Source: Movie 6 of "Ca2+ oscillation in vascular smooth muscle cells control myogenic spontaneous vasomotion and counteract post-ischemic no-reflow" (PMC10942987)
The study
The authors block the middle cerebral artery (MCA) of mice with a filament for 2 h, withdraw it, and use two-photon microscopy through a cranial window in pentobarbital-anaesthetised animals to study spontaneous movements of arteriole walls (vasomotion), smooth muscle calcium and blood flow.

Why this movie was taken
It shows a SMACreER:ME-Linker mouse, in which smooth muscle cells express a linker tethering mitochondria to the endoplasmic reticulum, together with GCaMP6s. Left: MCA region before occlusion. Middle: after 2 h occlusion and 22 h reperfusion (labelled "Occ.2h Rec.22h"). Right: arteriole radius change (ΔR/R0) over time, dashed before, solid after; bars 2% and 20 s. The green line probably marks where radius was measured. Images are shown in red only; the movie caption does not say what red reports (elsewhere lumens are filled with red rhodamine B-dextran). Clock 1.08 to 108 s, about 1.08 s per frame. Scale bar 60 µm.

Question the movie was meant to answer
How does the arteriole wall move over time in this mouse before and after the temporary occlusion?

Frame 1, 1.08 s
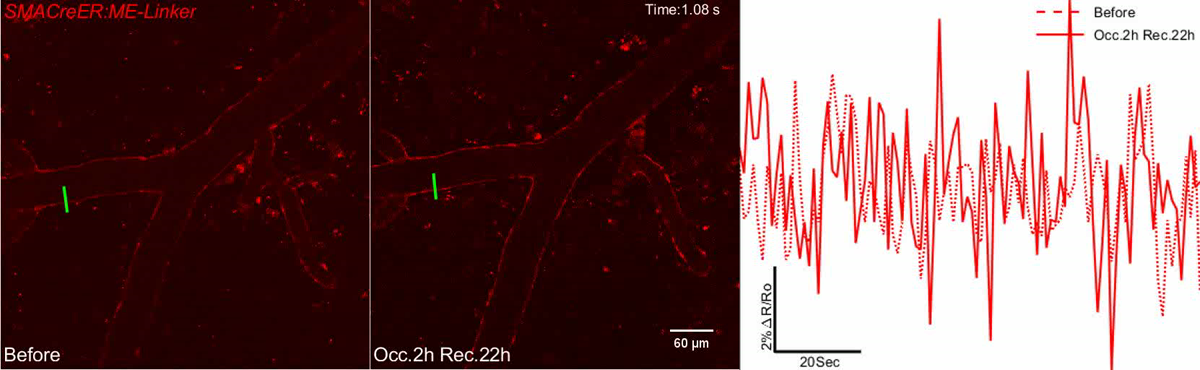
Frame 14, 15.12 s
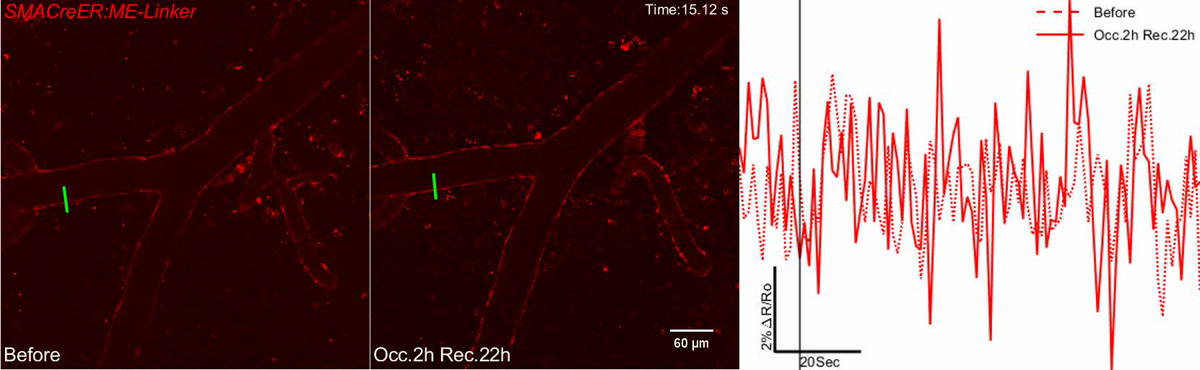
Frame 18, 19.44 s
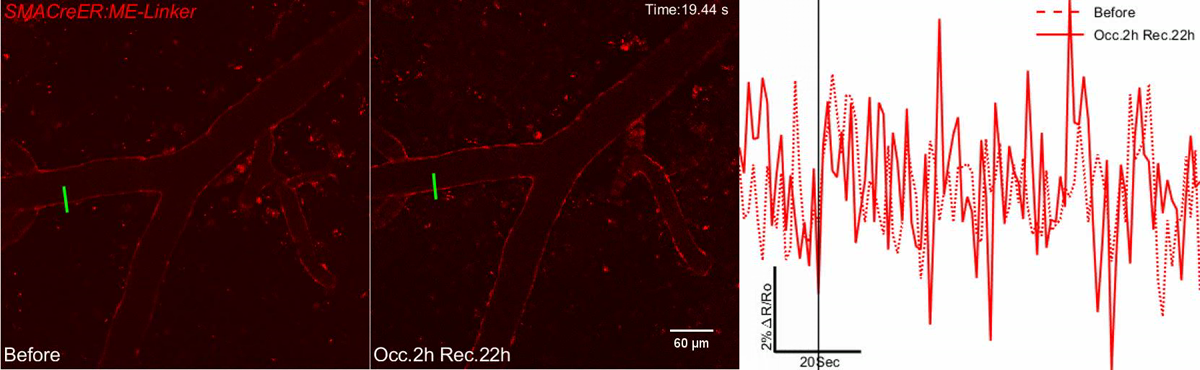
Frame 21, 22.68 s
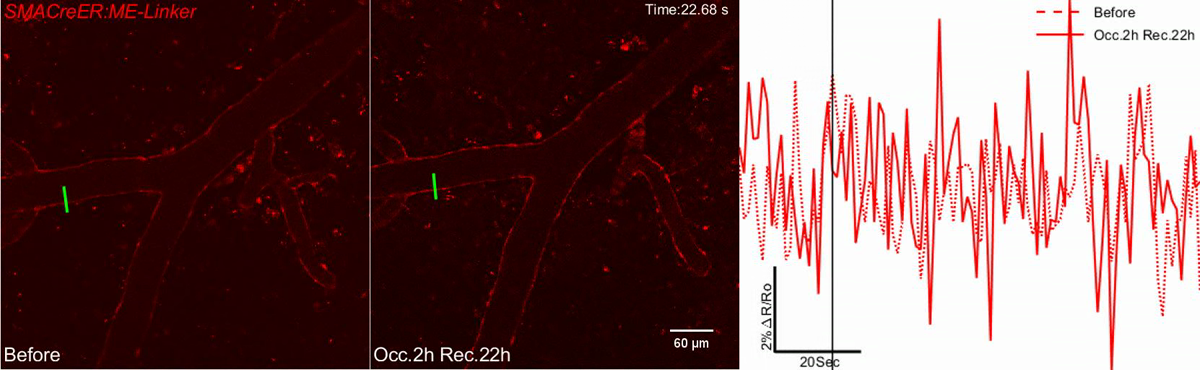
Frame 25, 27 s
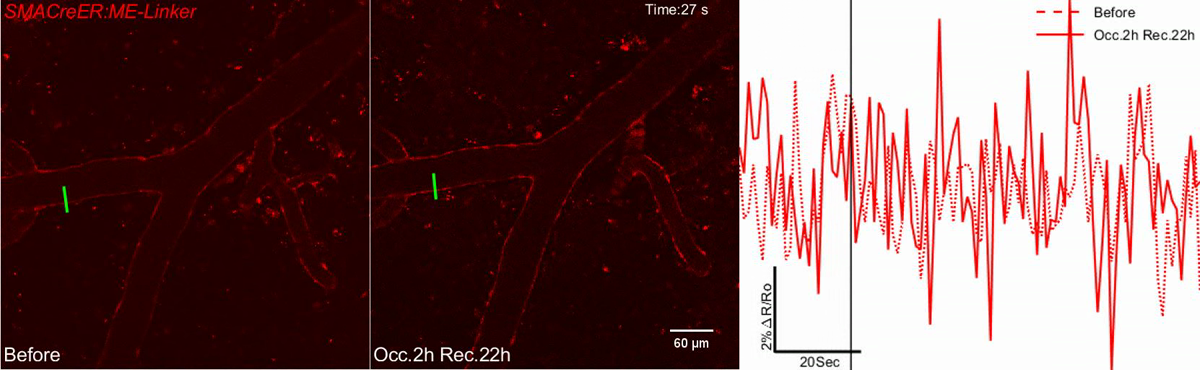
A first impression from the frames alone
Wall movement may have changed in kind after stroke: fast, sample-to-sample reversals replace slower runs although the total excursion is larger. Frames: the trace range is about 9% or more after reperfusion and under 6% before. The post-stroke trace reverses at almost every sample, and deep lows at 19.4, 45.4, 59.4 and 87.5 s are each followed within two samples by a large rebound. The pre-stroke trace has more multi-sample runs (high at 21-27 s, low to 43 s, near flat at 52-55 s, falling at 96-99 s). Knowledge: smooth muscle tone cannot reverse within 1 s, and heartbeat and breathing are too fast for this frame rate, so they would fold into apparent slow or random movement. Inference: a larger ΔR/R0 could be read as preserved vasomotion, yet it could reflect passive pulsation of a more compliant or less toned wall, or detection noise. Amplitude alone cannot separate protection from loss of active control.

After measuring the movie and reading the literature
Wall trace is larger, but not clearly jumpier
In the one vessel shown, the plotted artery-wall trace is larger a day after a temporary blockage, but its apparent change from slow to jumpy movement is not clearly more than chance, and measurement jitter may explain part of it.

What could not be tested comes first. No raw images, fast line scans, heartbeat or breathing records, or immobile reference exist here, so the cause of the rapid reversals is untested. Re-measuring the wall beside the line reproduced the plotted trace only weakly (r up to 0.36), and not at all in Movie 2.

What is seen concerns one vessel in one mouse. Its plotted trace is larger after reperfusion: range from 5.8% to at least 8.7% of the radius, variance 1.8-fold. All four deep lows named by the first reader are there and rebound quickly. The claimed change in kind is not established. Reversals occur at 56 of 98 points before and 65 of 98 after, against 65 expected from random numbers, and the uncertainty on both reversals and persistence reaches zero. The extra variance fills every band above 0.06 Hz, including that of genuine vasomotion.

These movements are tiny: 2% of the radius is a third of a movie pixel. Twenty-nine specks per panel, tracked like the walls, jitter frame to frame by 1.16% of the radius before and 1.67% after; the plotted trace by 0.93% and 1.46%. A similar rise in structures without muscle suggests measurement jitter. But the movie is compressed, its noise before stroke exceeds the trace's own, specks may move, the walls near the line are brighter after, and the post-stroke trace is not pure white noise. I therefore hold jitter as the main source of the reversals at about 50%.

Real movement is also likely. Averaged along the branch, each wall has a reproducible motion, larger after stroke, which the plotted trace partly follows (lower wall r 0.33) and specks do not share. It is smooth and mostly slow, opposite to the proposal. After stroke the walls move oppositely, as in a diameter change, but this tracks wall brightness (r -0.51), so focus shift remains possible.

In the single control movie the order is reversed: the large fast trace is before stroke. One control of another genotype cannot rule the proposal out.

The first reader's caution stands: amplitude alone cannot show active control at one frame per 1.08 s. 'Radius' here is one wall against a fixed visual midline, and power is shown only to 0.3 Hz. The paper reports the amplitude rise over several mice and reads it as rescue; one trace cannot overturn that. The nearest earlier work already notes heart-rate contamination at 1 Hz (PMC5622169). Nothing biological is left as new. Fast line scans across both walls with an immobile bead would decide.

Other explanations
Real preserved or enhanced vasomotion, the authors' reading (about 25%). For: 0.06-0.15 Hz variance doubles and the trace is not white; it shares movement with the averaged lower wall, which moves twice as much after stroke; Fig. 6d keeps a shoulder near 0.1 Hz on average. Against: no significant spectral peak here; variance rises about equally at all faster bands. Needs smooth muscle calcium or fast sampling at the same line: not available.
Passive pulsation of a less toned wall, folded by slow sampling (about 15%). For: breathing and a heart rate near 400-430 bpm (supplement) cannot be resolved at 1.08 s; post-stroke shared motion is partly in diameter. Against: similar speck jitter; shared motion mostly slow; control Movie 2 has the fast trace before stroke. Needs ECG and line scans: not available.
Focus (z) motion (about 10%). For: after stroke the walls move oppositely (r -0.55) and diameter tracks wall contrast (r -0.51). Against: the plotted trace itself does not track contrast (r -0.13, p 0.20). No z data.
Whole-field sideways drift is unlikely as the main cause: registration shift SD is 0.07 px before and 0.02 px after in y, though before stroke the trace does correlate with the two walls' joint sideways motion (r 0.33, p 0.01).
Digitising error: minor for the solid trace; possible for the dashed one.

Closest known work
Nearest opened: PMC5622169, rat pial flow by laser speckle. After carotid occlusion the 0.052-0.150 Hz share falls and the 0.150-0.500 Hz share rises, partly reversing at 60 min reperfusion; the authors say that at 1 Hz heart-rate information may be included in the fast band. Same idea of a shift to fast components and of aliasing; differs in species, model, flow instead of wall, and time point.
PMC10942987 (source, opened): same movie and amplitude rise; in what I read it does not separate noise or aliasing from vasomotion.
PMC6242982 (opened): about 600 Hz line scans across mouse MCA with ECG show heartbeat-locked diameter change; right method, no stroke.
PMC6454039 (abstract only): aliasing in slow fMRI. PMC12096159 (abstract only): vasomotion loss in amyloid angiopathy.
What is left as new: no established biological result; only the caution that this one movie cannot separate vasomotion, pulsation and jitter.

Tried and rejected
First automatic digitisations failed at spikes and for the dashed trace; replaced or hand-corrected. Sideways stage drift as main cause: shifts 0.07 and 0.02 px in y. Compression refresh as source of the diameter mode: steps no larger at refresh frames (0.081 vs 0.107 px). Slow drift as its source: wall anti-phase survives detrending and dropping 12 frames (r -0.52). Reproducing the plotted trace: weak at single positions, absent in Movie 2 at any lag. Calling the reversals a proven artefact: withdrawn, because the authors' raw-data noise was not measured.

